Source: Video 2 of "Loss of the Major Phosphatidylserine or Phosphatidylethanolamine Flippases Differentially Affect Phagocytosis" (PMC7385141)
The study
The authors film early Caenorhabditis elegans embryos to follow individual phagocytic cargos (midbody remnants left after cell division, and a polar body corpse), and test what happens to them when flippases that keep phosphatidylserine or phosphatidylethanolamine on the inner side of the plasma membrane are disrupted.

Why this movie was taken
It shows a tat-1 mutant embryo, lacking the major phosphatidylserine flippase, with a second midbody marker besides the myosin reporter used elsewhere. Yellow is mCherry::ZEN-4, a centralspindlin protein that labels midbodies and midbody remnants; grey is DIC. The arrowhead marks the P0 midbody remnant, from the first division of the zygote; other yellow spots are not identified by labels. Single panel: 8 fluorescence planes (1.2 µm apart) are projected over a single DIC frame. Wide-field microscopy, room temperature. The printed clock runs from 0 to 9 min over 28 frames (about 20 s apart). Scale bar 10 µm.

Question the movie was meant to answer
What happens to the P0 midbody remnant over time in a tat-1 mutant embryo, and where does its label go relative to the neighbouring cells?

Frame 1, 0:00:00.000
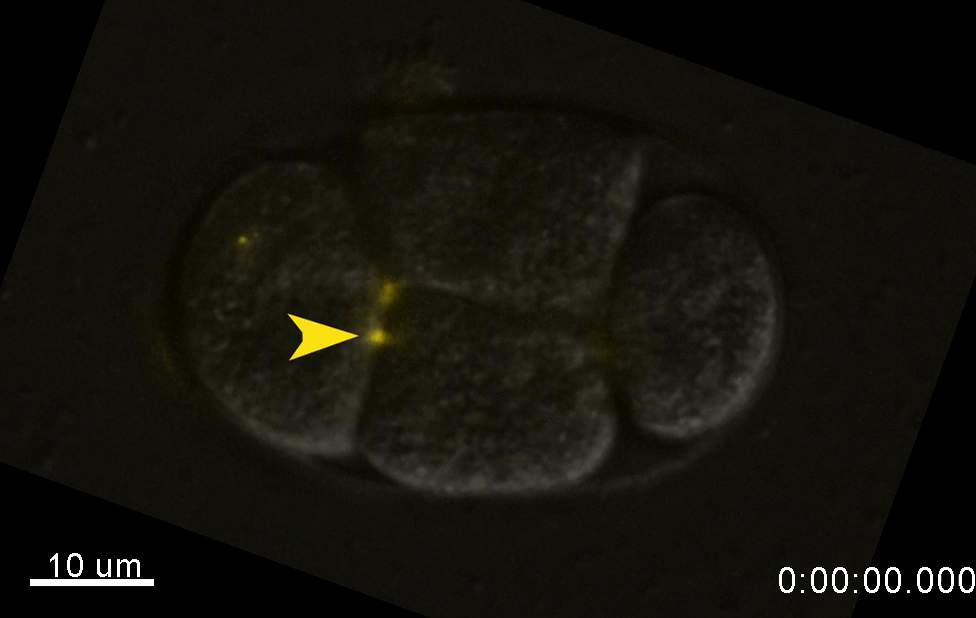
This is a four-cell C. elegans embryo inside its eggshell. Its arrangement suggests that ABa is the end cell beside the marked remnant, P2 is at the opposite end, and ABp and EMS lie between them. When the zygote P0 divided into AB and P1, the intercellular bridge was packed with bundled microtubules and centralspindlin, including ZEN-4. In earlier work on these embryos, abscission on both sides of the midbody releases it as a membrane-wrapped remnant between the cells. A neighbour then engulfs it, often EMS for the P0 remnant, and degrades it in a phagosome. Phosphatidylserine exposed on a cargo's surface is a common "eat me" signal. TAT-1 normally flips this lipid inward, so its loss may expose it on remnants and on living cells alike, which could hasten uptake or confuse recognition.

The P0 remnant now sits as a compact ZEN-4 focus at the ABa–EMS contact, the boundary inherited from the first division, so it has not visibly moved into either cell. A second focus near the ABa–ABp–EMS junction is probably the AB midbody, and a faint patch between EMS and P2 may be the P1 midbody. Because fluorescence depths are projected onto one DIC plane, the P0 remnant could be still attached, free between the cells or just being enclosed.

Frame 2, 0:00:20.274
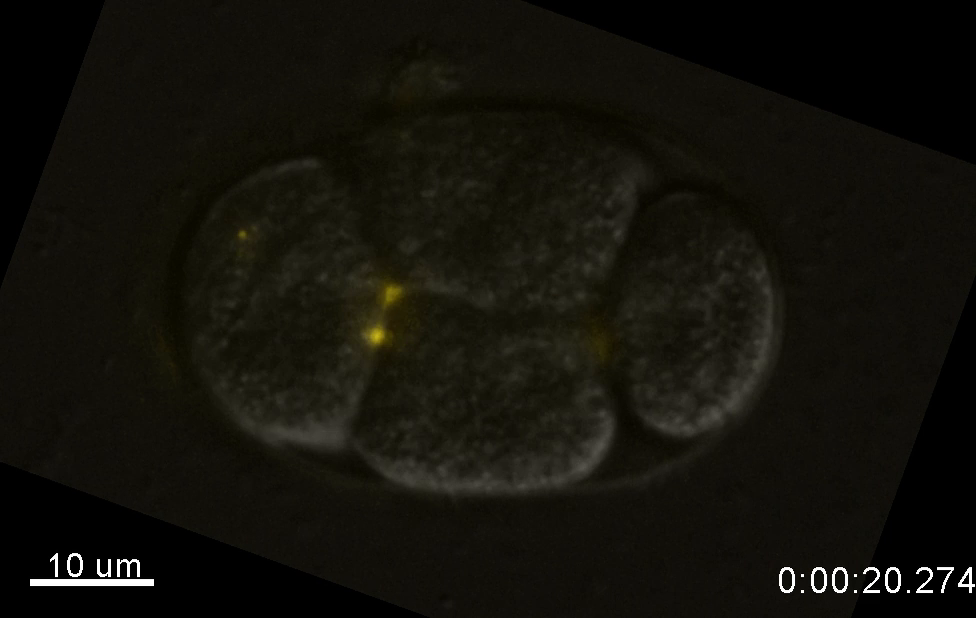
The P0 remnant is still held at the ABa–EMS contact and has not entered either cell: over these 20 s its ZEN-4 focus stays compact, equally bright and on the boundary. Centralspindlin is therefore still packed together, with no sign of the dispersal expected once a remnant is broken down. The probable AB midbody at the three-cell junction and the patch between EMS and P2 do strengthen. These are younger structures, so their ZEN-4 may still be compacting, although they could also be coming into better focus.

The AB midbody is drawn out toward the P0 remnant along the ABa boundary, as it already was at the start. Midway between the two, the label is no brighter than the surrounding blur, so a bridge joining them is not shown. The four cells keep their arrangement, and none shows a clear cup or protrusion around the remnant. Loss of TAT-1 has not produced visible internalization by this point.

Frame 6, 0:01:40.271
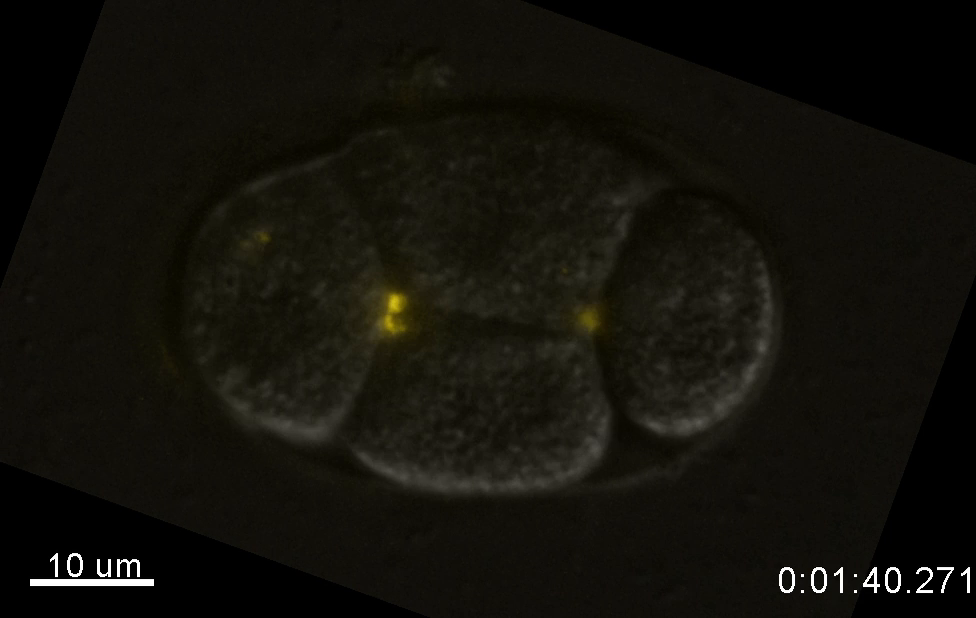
The P0 remnant is being carried along the ABa–EMS contact toward the probable AB midbody, rather than moving deep into either cell. The gap between their ZEN-4 foci shrinks steadily from about 3.8 to 1.8 µm, until both sit at the ABa–ABp–EMS junction. The AB midbody shifts toward the remnant too, and the ABp–EMS boundary straightens, so cell rearrangement probably moves both. Cortical flow, known to reposition midbodies in early embryos, could contribute, as could a residual tether, though no distinct bridge can be seen between them.

The P0 focus loses its rounded shape and becomes lobed, with an extension toward EMS. This could be the remnant turning or its membrane being pulled at the start of uptake, but the projection cannot show whether EMS encloses it. Its ZEN-4 keeps nearly the same peak brightness, so degradation is not evident. Meanwhile both younger structures, the AB midbody and the probable P1 midbody between EMS and P2, become brighter and more distinct, consistent with ZEN-4 compacting after the later divisions, or with the midbodies coming into focus.

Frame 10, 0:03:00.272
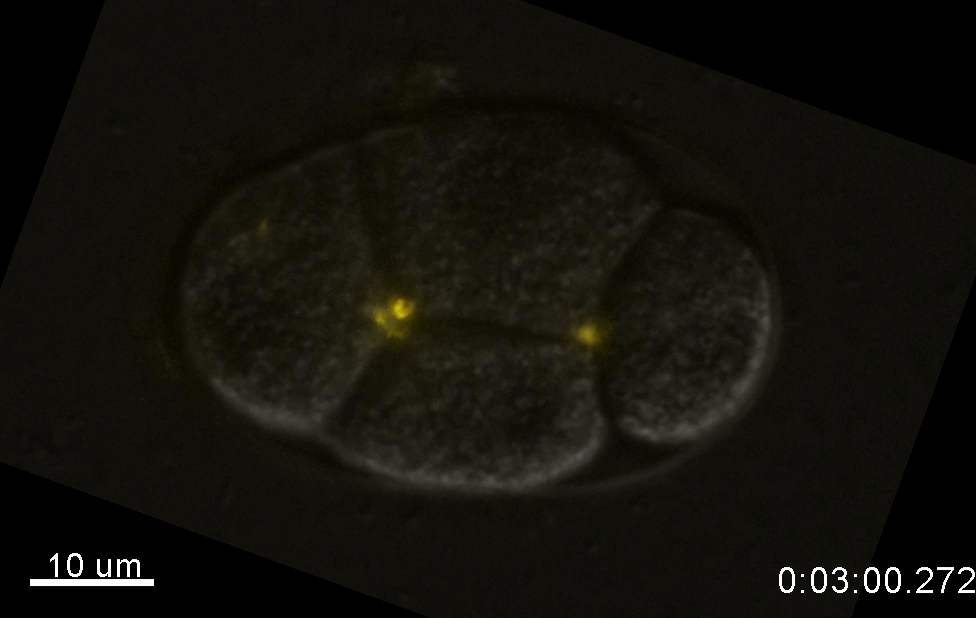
The P0 remnant is now turning or being reshaped at the ABa–ABp–EMS junction, and part of its ZEN-4 has shifted toward ABa. For about 40 s it sits stacked against the probable AB midbody with little change. Over the next 40 s the pair pivots and the P0 label stretches into an irregular, lobed arc, one end reaching the ABa side while the other stays near EMS. This weakens my suggestion of uptake toward EMS. ABa might be starting to engulf it, or cell movements may be pulling the remnant's membrane out of shape; the projection cannot show whether ABa encloses it. The label remains bright, so there is still no clear sign of degradation.

The cells are shifting too: the ABa–ABp boundary becomes steeper, ABp extends further over P2, and EMS's anterior corner advances under ABa. Such movement could drag the junction and rotate both structures. The probable P1 midbody stays at the ABp–EMS–P2 junction, slightly more compact.

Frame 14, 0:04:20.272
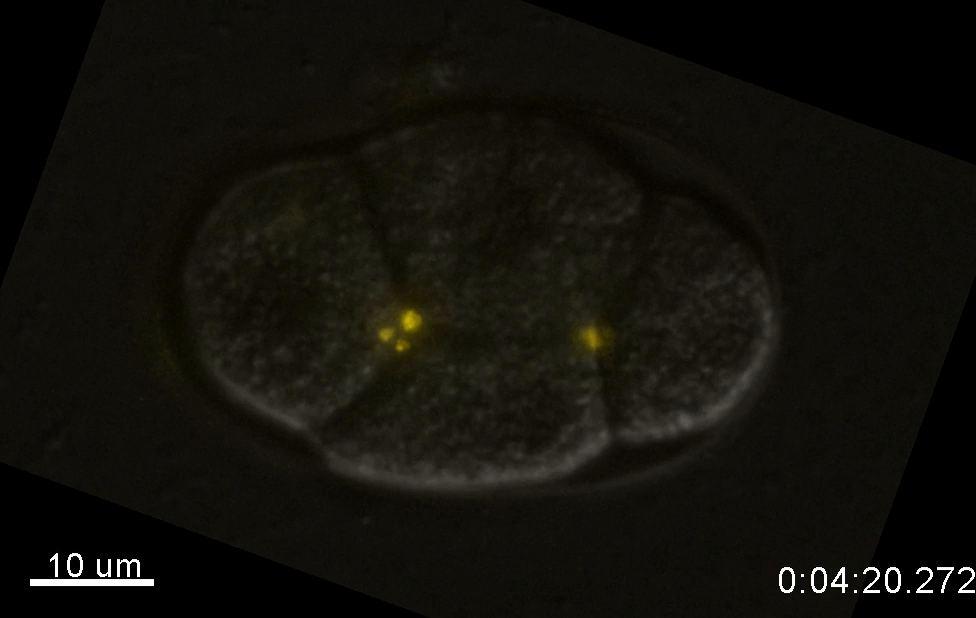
The P0 remnant is probably breaking into pieces at the ABa–ABp–EMS junction, without being carried off into a cell. Its ZEN-4 arc opens a gap within about 20 s. By 40 s it has resolved into two small foci, one on the ABa side and one at the ABa–EMS contact, beside the larger, still compact AB midbody. They hold about 2 µm apart for 40 s, then draw slightly together, to about 1.5 µm.

This fits fragmentation better than simple turning, though a continuous ring seen edge-on, or an unlabelled membrane bridge, could also look like two spots. Perhaps ABa and EMS both grip the remnant and pull, which extra phosphatidylserine exposure in this mutant might encourage. In another tat-1 embryo from this study, F-actin gathers on both sides of the P0 remnant before it divides between these two cells; actin is not labelled here. The projection cannot show whether either piece is enclosed. ZEN-4 remains concentrated in both pieces, so this looks like physical splitting, not degradation.

P2 meanwhile presses more fully against EMS, narrowing the cleft between them, while the probable P1 midbody stays at its junction.

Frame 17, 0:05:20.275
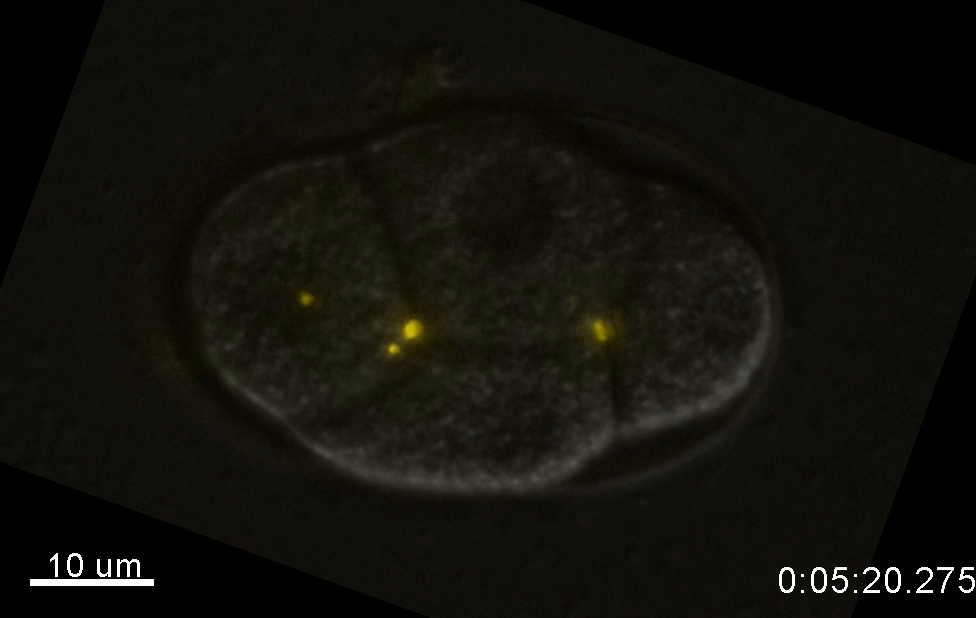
ABa has probably engulfed one piece of the P0 remnant and is carrying it inward, while the other piece stays at the ABa–EMS contact, next to the AB midbody. The ABa-side ZEN-4 focus breaks away and travels about 5 µm in the first 20 s, roughly 2.5 µm in the next 20 s, then stalls or drifts back slightly near the middle of ABa. This confirms physical splitting and weakens the edge-on ring alternative.

That early speed, at least 0.25 µm/s, is faster than the slow drift of the cell contacts and fits a small vesicle released from tension or hauled along microtubules, probably by dynein toward the centrosome. The projection leaves some chance that it moves along ABa's upper or lower surface. Its ZEN-4 remains a compact point, so uptake has not yet led to visible dispersal. The piece left behind rounds up, with no sign of entering EMS. The AB and P1 midbodies hold their junctions, so only the older remnant is being dismantled.

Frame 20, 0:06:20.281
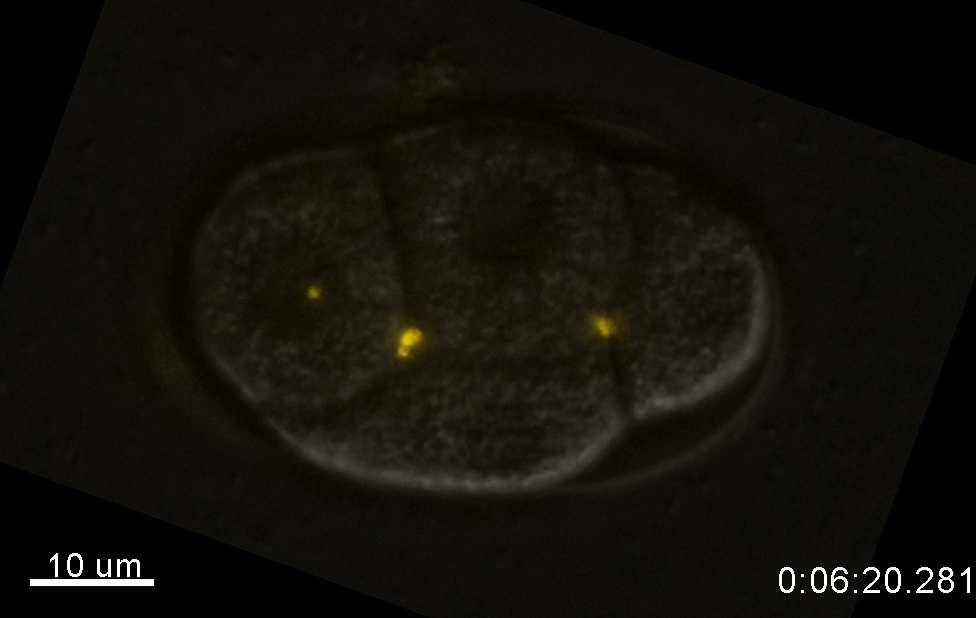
ABa now seems to be holding its piece of the P0 remnant rather than transporting it. The ZEN-4 focus wanders by about 1 µm or less with no consistent direction, at the edge of a smooth zone in mid-ABa that is probably the nucleus. This fits a phagosome delivered by dynein and parked near the nucleus or centrosome, where, in other phagocytic cells, lysosomes gather and fuse. Its staying in mid-cell while ABa's boundaries shift also favours an internal vesicle over one riding on the surface. ZEN-4 stays compact, so I see no sign of breakdown.

The other piece is not taken inward. It draws closer to the AB midbody, the gap falling unevenly from about 2.2 to 1.2 µm, until their labels touch as one lobed cluster. The junction shifts about 1 µm toward EMS and the ABa–ABp boundary steepens further, so cell rearrangement probably squeezes them together, though the projection could exaggerate the contact. The probable P1 midbody stays put.

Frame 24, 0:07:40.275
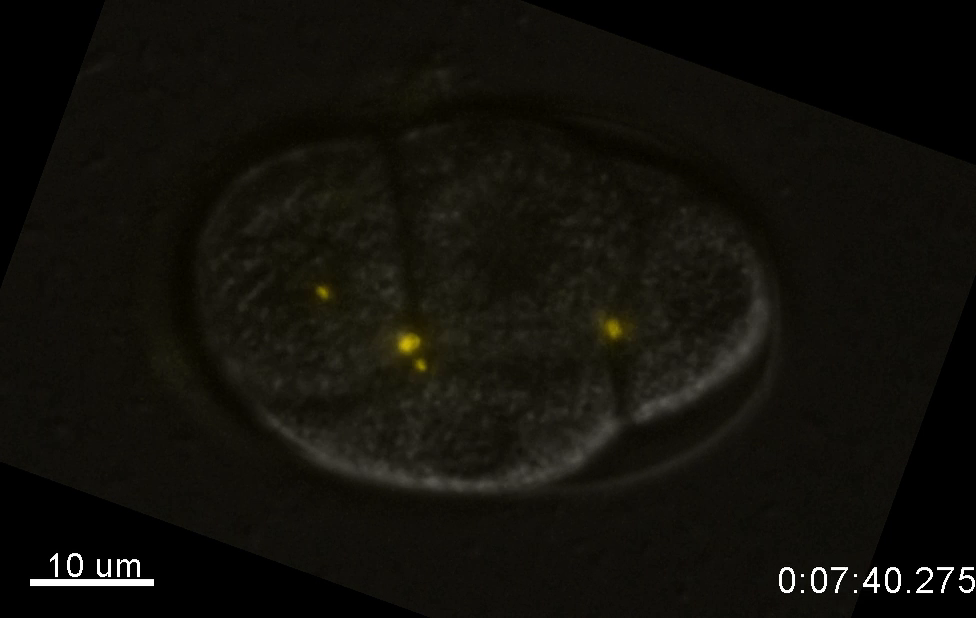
The piece of P0 remnant left at the junction is now moving toward EMS, so EMS may be taking up what ABa did not. Over the first 40 s it pivots around the AB midbody from the ABa side, staying about 1.3 µm away. It then steps clear within about 20 s, ends roughly 2 µm away on the EMS side, and holds there. That brief step, while the AB midbody barely moves, fits release of a contact or a local pull better than the junction drift I favoured earlier. It remains so close to the boundary that the projection cannot show whether EMS encloses it.

ABa keeps its piece in mid-cell, shifted by less than 1 µm and still compact. Meanwhile the smooth nuclear zones of ABa and ABp lose definition, and ABa's granules fall into streaks. Both cells are probably entering mitosis, with nuclear envelopes breaking down and astral microtubules aligning granules, although a DIC focus change could contribute.

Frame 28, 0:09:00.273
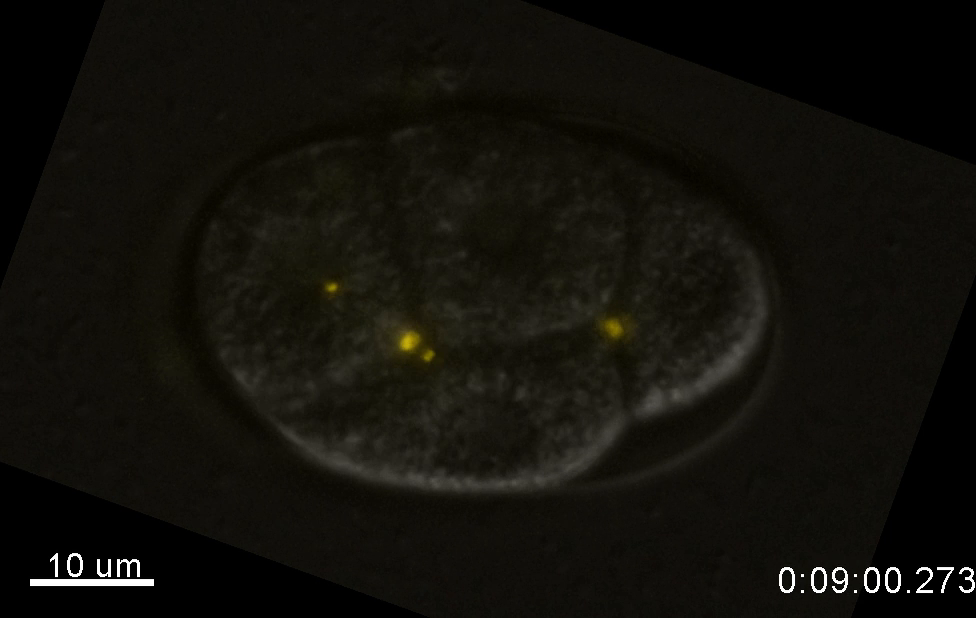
EMS may now hold the remaining piece of the P0 remnant just inside its border, but these frames do not settle it. The ZEN-4 focus moves out to about 2.8 µm from the AB midbody in the first 20 s, returns to about 2 µm, then swings round toward the ABp–EMS boundary, while the AB midbody stays still. That mobility fits a shallow phagosome in EMS or a fragment held loosely between cells. The authors' caption reports uptake by two neighbouring cells, and in their other tat-1 embryo the EMS half ends 4–5 µm from the AB midbody, deeper than here.

ABa keeps its piece in mid-cell, now about 0.8 µm nearer ABp, consistent with a retained phagosome. The focus stays compact; in earlier work mCherry-labelled midbody myosin lasted about 40 min after engulfment of the AB remnant [PMC5087666], so persistence here does not mean digestion is blocked.

Mitotic entry remains possible but unproven. A smooth round zone sharpens again in ABp, and granules radiate around a clear centre in ABa by the end. Either an intact nucleus or the clear zone around a forming spindle could look like this, and cell boundaries also change contrast, suggesting a focus change.

By the end, this tat-1 embryo has split its P0 remnant between ABa and the EMS side of the junction, without visibly degrading either piece.

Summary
An early embryo must clear the midbody remnants left by its divisions; in earlier work, neighbouring cells engulf them and digest them in phagosomes, and EMS normally takes the P0 remnant [PMC6983721]. Phosphatidylserine exposure helps mark such cargo, and TAT-1 normally limits that exposure. Here, in a four-cell tat-1 embryo, the P0 remnant starts as a compact ZEN-4 focus at the ABa–EMS contact (0:00). By 1:40 it has reached the probable AB midbody at the ABa–ABp–EMS junction, probably carried by cell rearrangement. It stretches into an arc by 3:00 and appears as two small foci by 3:40. Between 4:20 and 5:20 the ABa-side focus breaks away and moves about 7 µm inward, then stays in mid-ABa until 9:00, probably in a phagosome. The other piece remains near the junction, touching the AB midbody at 6:20, then shifting to its EMS side at about 7:20 and staying there until 9:00. Both pieces keep compact ZEN-4, so neither is visibly degraded. The probable P1 midbody stays at its junction.

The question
The P0 remnant divides: part of its ZEN-4 label goes into the ABa region and part ends on the EMS side of the junction. The frames up to 3:00 show its approach and stretching, 3:20–4:20 the separate foci, 4:20–5:20 the departure, and 6:20–9:00 the lasting separation. Fragmentation is well supported. The authors' caption describes internalization by two neighbouring cells. These frames strongly suggest uptake by ABa and are compatible with uptake by EMS, but projected fluorescence over one DIC plane cannot establish depth or an enclosing membrane, and the EMS-side piece never gets more than about 3 µm from the AB midbody. Only the first frame carries the arrowhead, so later identities rest on tracking past the AB midbody. Nine minutes is also too short to judge digestion, since mCherry-labelled midbody myosin normally lasts about 40 min after engulfment of the AB remnant [PMC5087666]. Without a control here, the movie cannot attribute the splitting to loss of TAT-1.

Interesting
The P0 remnant's pieces separate at different times, while the adjacent AB midbody stays compact. ABa and EMS may each pull off a share: in the authors' other tat-1 embryo, F-actin covers both sides of the remnant before it splits between these cells. Remnant age or incomplete AB abscission may decide what is spared. I am fairly confident of the splitting, less of the mechanism. Membrane and phosphatidylserine reporters filmed in 3D, with wild-type controls and actin or Rac (CED-10) disruption, would test this.

The departing piece moves at 0.25 µm/s or more, then parks in mid-ABa. Dynein transport of a phagosome is plausible, as is recoil from tension; my confidence is moderate. Faster imaging with microtubule and lysosome markers, plus acute dynein inactivation, would distinguish them.

A faint focus already lies in ABa at 0:00 and fades gradually until it is no longer distinct by 4:20. It could be a meiotic midbody remnant or the second polar body, which AB cells normally engulf about 5 min after the four-cell stage [PMC11581207], or simply autofluorescence or a change of depth. My confidence is low. Filming from meiosis and imaging embryos without mCherry would test it.

